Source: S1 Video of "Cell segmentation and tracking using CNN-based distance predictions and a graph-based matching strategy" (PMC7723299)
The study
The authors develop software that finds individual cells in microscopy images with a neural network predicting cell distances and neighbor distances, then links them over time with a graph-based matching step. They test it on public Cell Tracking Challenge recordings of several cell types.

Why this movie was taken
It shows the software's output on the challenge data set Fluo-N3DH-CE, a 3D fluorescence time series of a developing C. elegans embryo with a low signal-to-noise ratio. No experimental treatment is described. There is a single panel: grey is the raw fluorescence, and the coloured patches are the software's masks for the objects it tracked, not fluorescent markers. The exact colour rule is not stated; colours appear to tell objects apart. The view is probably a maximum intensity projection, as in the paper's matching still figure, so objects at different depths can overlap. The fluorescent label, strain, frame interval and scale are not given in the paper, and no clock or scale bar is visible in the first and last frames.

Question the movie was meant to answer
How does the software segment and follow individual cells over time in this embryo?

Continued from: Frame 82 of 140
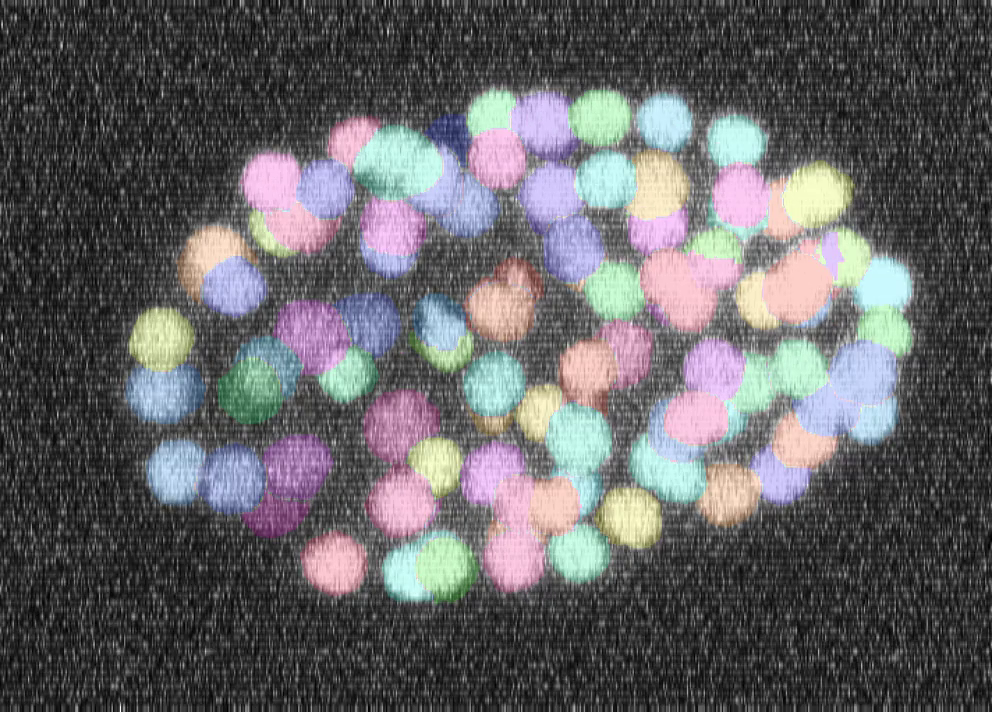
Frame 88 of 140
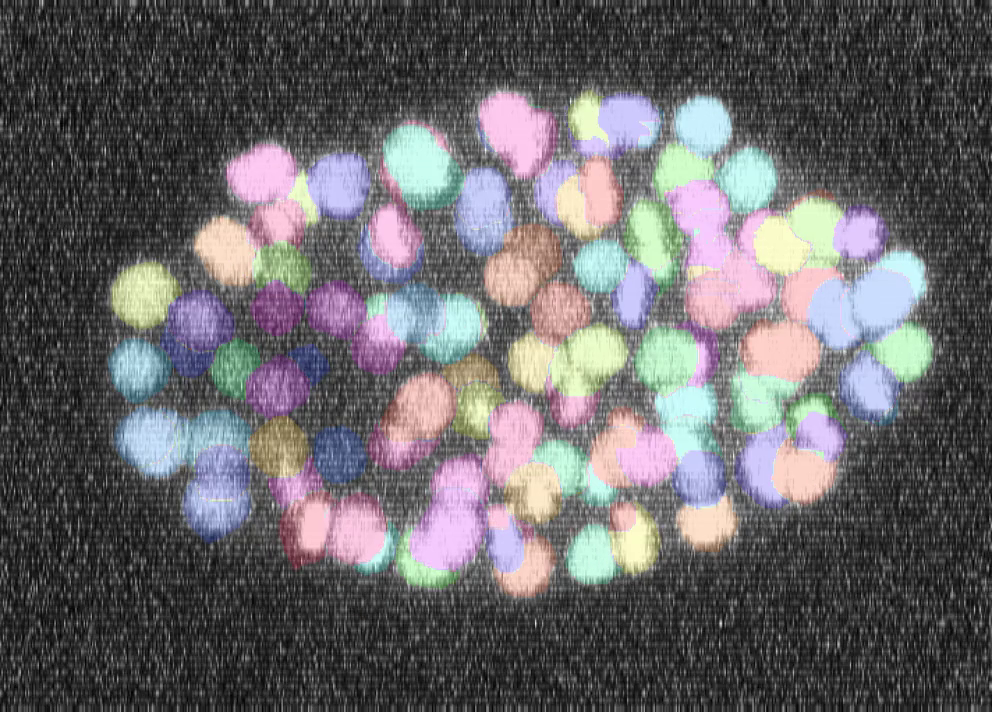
The embryo leaves its lull as several internal posterior cells divide, just before what is probably the next AB round, from 64 towards 128 cells. The presumed E nucleus followed since its birth stays round for about 32 frames, then forms a bright, narrow plate, and one frame later two small, compact nuclei take its place. Within the same two or three frames at least two other internal posterior nuclei narrow or give way to small pairs. This cluster fits E going from four to eight cells, with E again slower than MS, whose last cycle took about 20 frames. D cells, and possibly the germline founder P4, may be among them, since overlap hides some mothers.

Narrow nuclei and bars then appear near the anterior end, giving a few small, close pairs. By now, narrow nuclei also occupy the mid-dorsal region and ventral edge. This again fits an anterior-biased wave, with similar inherited cell-cycle timing bringing AB cousins into mitosis nearly together. Many nuclei remain round, so the round is probably early. Crowding and large masks merging neighbours, especially ventrally, make counts unreliable and could hide some divisions.

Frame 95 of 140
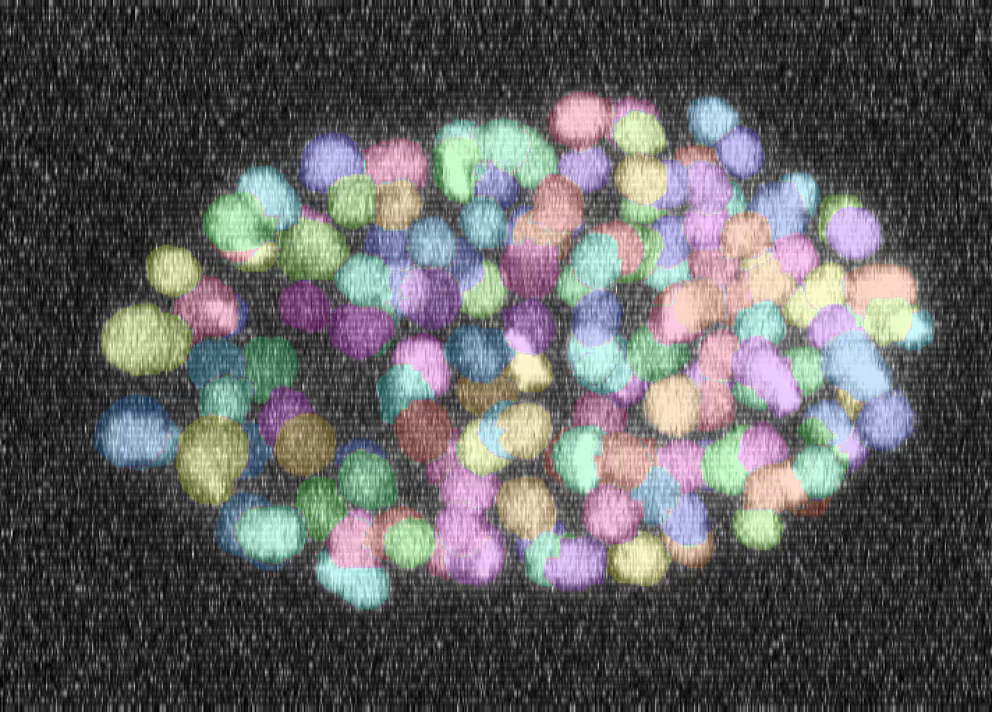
The embryo carries the AB round most of the way through and then re-enters a mostly interphase state. Narrow nuclei in the mid-dorsal region come first, and within two frames bars and tight pairs line much of the dorsal edge and reach its posterior half, while many anterior nuclei are already small and compact. This supports an anterior-biased wave with the posterior cells lagging. The last mitoses are at the posterior end: a nucleus on the ventral posterior margin condenses brightly first, and a few frames later another at the tip forms a bright bar and is replaced by two compact nuclei. They may be late AB cells or C or D descendants. The new nuclei then round up and swell as chromatin presumably decondenses, leaving few convincing plates. Tracked objects rise to roughly 120 or more, short of the count expected with 128 AB cells, so merged or hidden nuclei, or some undivided cells, must remain.

Several dim internal posterior nuclei stay round throughout, including the pair that replaced the tracked E nucleus. They are probably newly formed E cells, which in other work divide slowly.

By the end, broad, elongated masks at the posterior tip probably each cover two daughters or neighbours, since they lack a condensed plate. Meanwhile neighbours shift along the posterior dorsal edge, probably settling after division or rearranging in gastrulation.

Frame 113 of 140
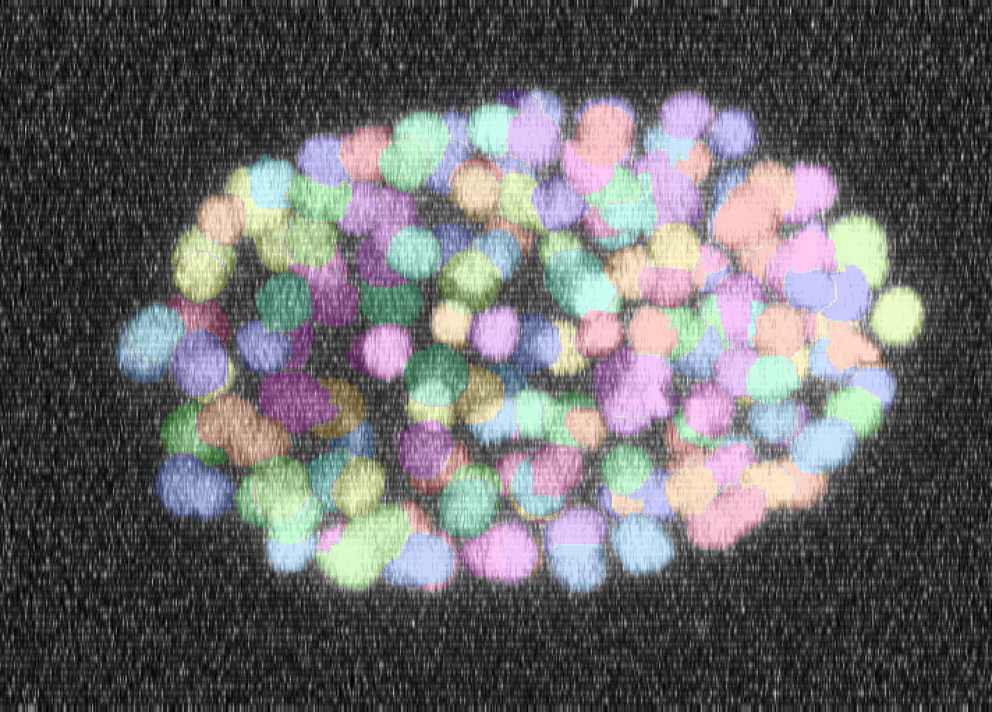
The embryo stays mostly in interphase, with scattered divisions rather than another AB wave. Soon after the lull begins, a nucleus near the centre forms a narrow, bright plate and is gone from that position at the next view, with another narrow nucleus nearby on the ventral side. These could be MS cells going from sixteen to thirty-two, given the delay since their last round, but crowding hides their daughters. Later, a round internal nucleus just dorsal of centre is replaced by two compact, bright objects on opposite sides of its former position, a convincing anaphase; its lineage is uncertain.

No AB wave returns over these 18 frames, consistent with cycles lengthening. In other work, gap phases and zygotic control appear as cells approach differentiation.

Posterior-tip objects give way to smaller nuclei, through division or mask separation. Nuclei continue to rearrange, lining the dorsal and posterior margins around sparser interior gaps, presumably occupied by cytoplasm of internalized cells, including E.

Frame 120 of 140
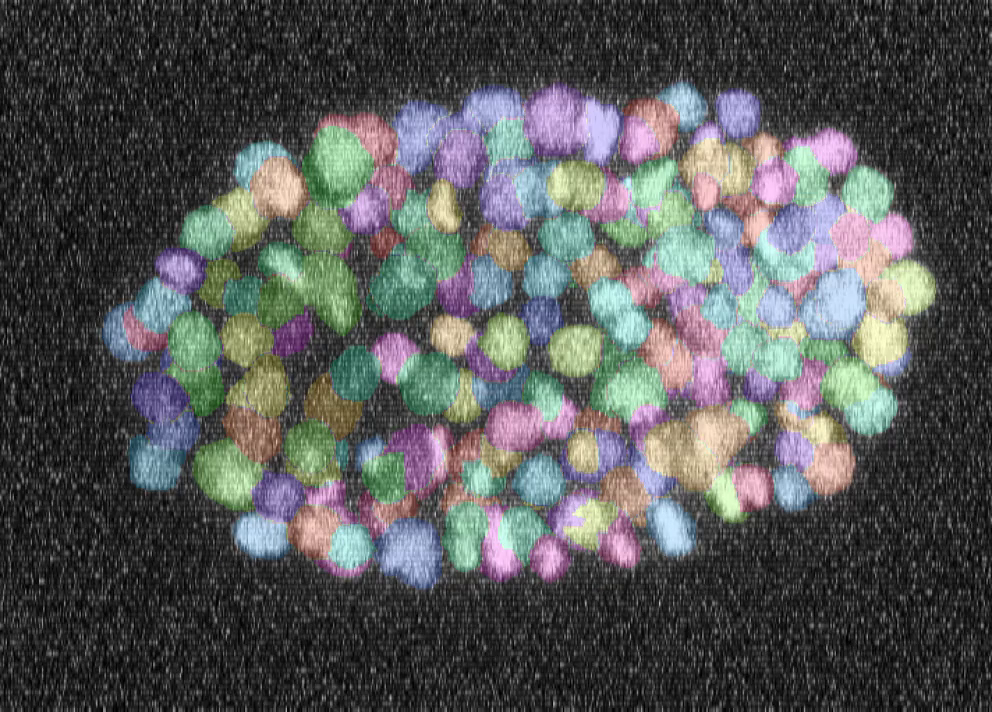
The embryo leaves its lull and enters another broad round of division, most likely AB going from 128 towards 256 cells. The first few frames stay mostly interphase. Bright, narrow nuclei then appear among the crowded anterior cells, and within a frame or two bars and tight pairs also form along one flank, where several large nuclei give way to smaller, compact ones. Many nuclei elsewhere remain round, and a narrow one persists on that flank, so the round looks unfinished.

The last such round began about 30 frames ago, against about 23 for the one before, which supports lengthening AB cycles.

Among the sparse internal posterior nuclei, bright bars also appear, and one is still plate-like now. These may be E cells approaching their 8-to-16 step, though overlying cells could explain them. The posterior tip gains small nuclei by division or mask separation. Large composite masks in the anterior half probably join neighbours, so I would not give a count.

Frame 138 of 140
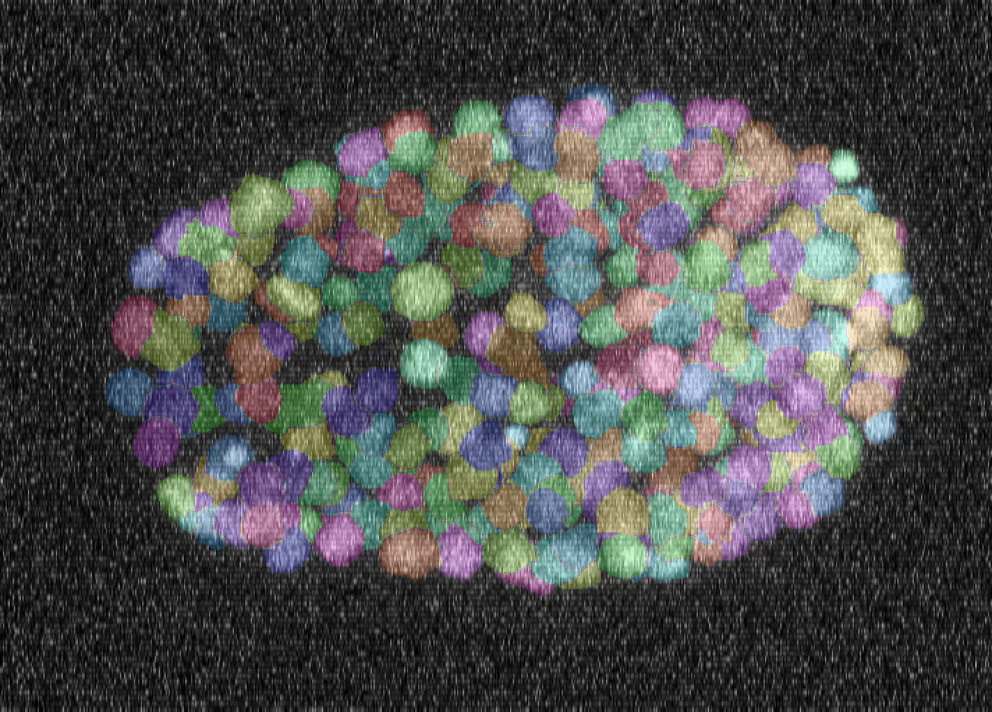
The embryo completes most of the broad, probably AB round, then returns to a mostly interphase state. Bright bars persist at the anterior end early on, while the earlier-dividing flank already carries small nuclei that round up. Later mitoses are scattered: a nucleus near the centre brightens, forms a tilted metaphase plate and then gives way to smaller nuclei, and two more plates follow just anterior to it. This staggered tail could be MS or other slower lineages, or late AB cells; crowding prevents a choice.

By now the anterior half is densely packed with small nuclei, while the posterior interior keeps larger, sparser ones. One bright, narrow nucleus there may be in mitosis, so divisions have not stopped entirely.

Three tiny, bright spots, one ventral of centre, one near the posterior ventral margin and one at the anterior dorsal edge, stay compact over several frames while neighbours swell. Each covers only about a third of a typical nucleus. They first become visible late in this interval, the anterior one just after a bright plate in the same place, which argues against polar bodies left from meiosis. They are more likely late-born dying cells with condensed chromatin; in other work, many cells fated to die are the smaller daughters of unequal divisions [PMC12131072]. I see no engulfment, and small or partly masked nuclei remain possible.

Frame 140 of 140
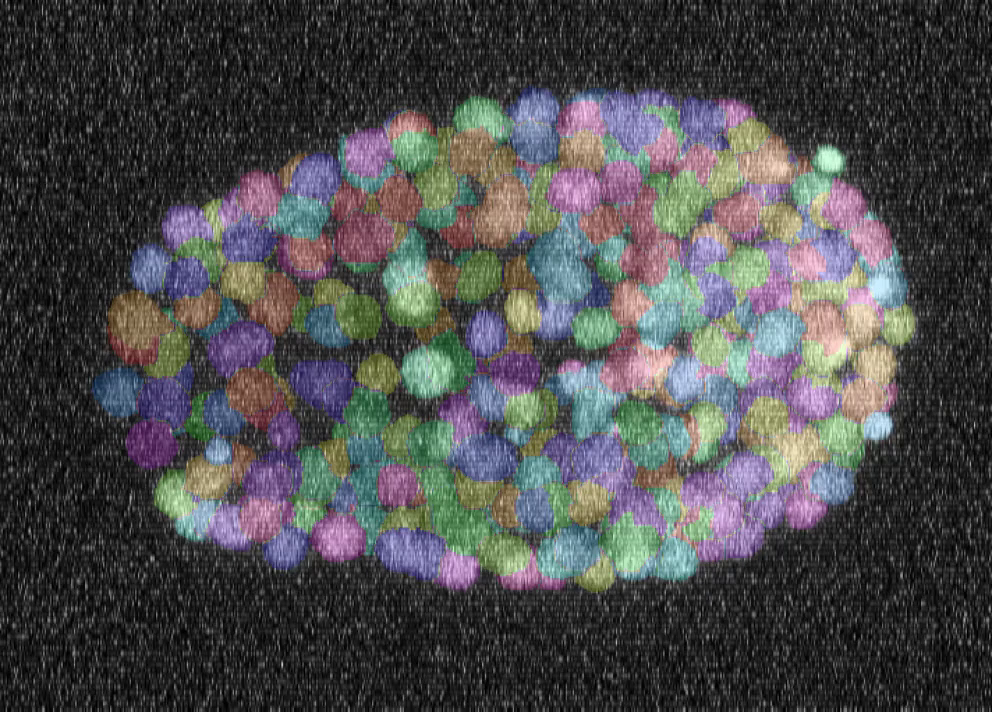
The embryo ends the movie mostly in interphase, with crowded, round nuclei, no new division wave and no sign of elongating into a worm shape. The bright, narrow nucleus in the posterior interior is gone in the next frame, and only broader, dimmer nuclei lie nearby. This fits a cell leaving metaphase, although overlap prevents me from identifying its daughters.

The large central nucleus becomes oval and then two-lobed. Without a condensed plate, and with both lobes still broad, I favour neighbours sliding apart in depth over division, but a mitosis between frames is possible. Internal posterior nuclei also change neighbours quickly, probably as cells keep rearranging.

The compact spot near the posterior ventral margin stays small and now has its own mask, and another persists at the anterior dorsal edge. The one ventral of centre shrinks and fades. Spots that stay small, or shrink, are unlike freshly separated daughters that will live, which should swell. Dying cells therefore remain the likelier guess, although a nucleus slipping behind its neighbours would also fade.

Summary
The early C. elegans embryo divides its fixed volume into ever more, ever smaller cells, each lineage keeping its own cell-cycle clock. The label is probably chromatin-bound, since nuclei condense into bright plates, separate into small daughters and then swell. Tracked nuclei rise from two (frame 1, probably the AB sisters with P1 undetected) to about 12 (frame 19), 26 (frame 37) and 51 (frame 62). The count and division order support the lineage assignments, which remain inferred.

The presumed AB nuclei divide in near-synchronous waves around frames 8–10, 17–19, 29–30, 44–48, 63–68, 86–94 and 117–125, the later ones broadly anterior first. Other lineages divide between them: presumed MS near frames 35–37, 53–57 and 73–78, and presumed E more slowly, near 52–53 and 83–87. The E cells shift inward before their first of these divisions, consistent with gastrulation. From about frame 48 the AB nuclei brighten in interphase while the presumed germline founder P4 does not. By frame 140 the embryo is mostly in interphase, with small nuclei packed anteriorly, larger and sparser ones in the posterior interior, and no elongation.

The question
The movie answers the question partly. The software detects nuclei and assigns each a mask, which lets it follow births while nuclei are well separated. Through about frame 62, counts near 12, 26 and 51 match known stages, and masks capture many plates and sister pairs. One presumed E nucleus can be followed from its birth at frame 53 to its own plate at frame 85, though its mask changes near frame 80.

Mitosis and crowding are the weak points. A thin metaphase plate (frame 23), the presumed C cell (frames 24–26) and a new daughter (frame 67) have no mask. Later, neighbours share masks that merge, split or swap without mitosis, as in the central cluster around frames 48–52, at the posterior tip in frame 95 and in the anterior half from frame 120. The view shows neither the matching step nor explicit mother–daughter links, and without ground truth tracking accuracy cannot be judged. Brightness cannot be compared across frames 68, 95, 115 and 135, where the whole image darkens in one step.

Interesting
1. AB rounds slow down steadily. Successive waves begin about 9, 12, 15, 19, 23 and 30 frames apart. This could reflect longer S phase or added gap phases. I am confident of the trend, less of exact timing. Manually corrected lineages with a PCNA reporter would show which phase lengthens.

2. The presumed E nuclei wait about 29 frames, twice the MS cycle, and move inward before dividing (frames 23–53). The delay is clear and matches published times; ingression is only moderately supported in projection. The two need not be coupled: wee-1.1 mutants shorten the Ea/Ep cycle without disturbing gastrulation [PMC4152275]. A membrane marker with an end-1 reporter in the full 3D stack, in wee-1.1 mutants, would test whether ingression then finishes before or after division.

3. AB nuclei brighten by roughly a third to a half between frames 48 and 62 at similar size, while P4 fades slightly. This is probably zygotic expression of the reporter, with PIE-1 silencing the germline [PMC11631511]. Depth or uneven maternal loading could contribute. Depth-corrected intensities from the raw stack, with and without pie-1, would test it.

4. Three compact, bright spots appear at about frames 126–133 and stay small while neighbours swell. Their late appearance favours dying cells over polar bodies; confidence is low. A CED-1 engulfment reporter or a ced-3 mutant would test for apoptosis.

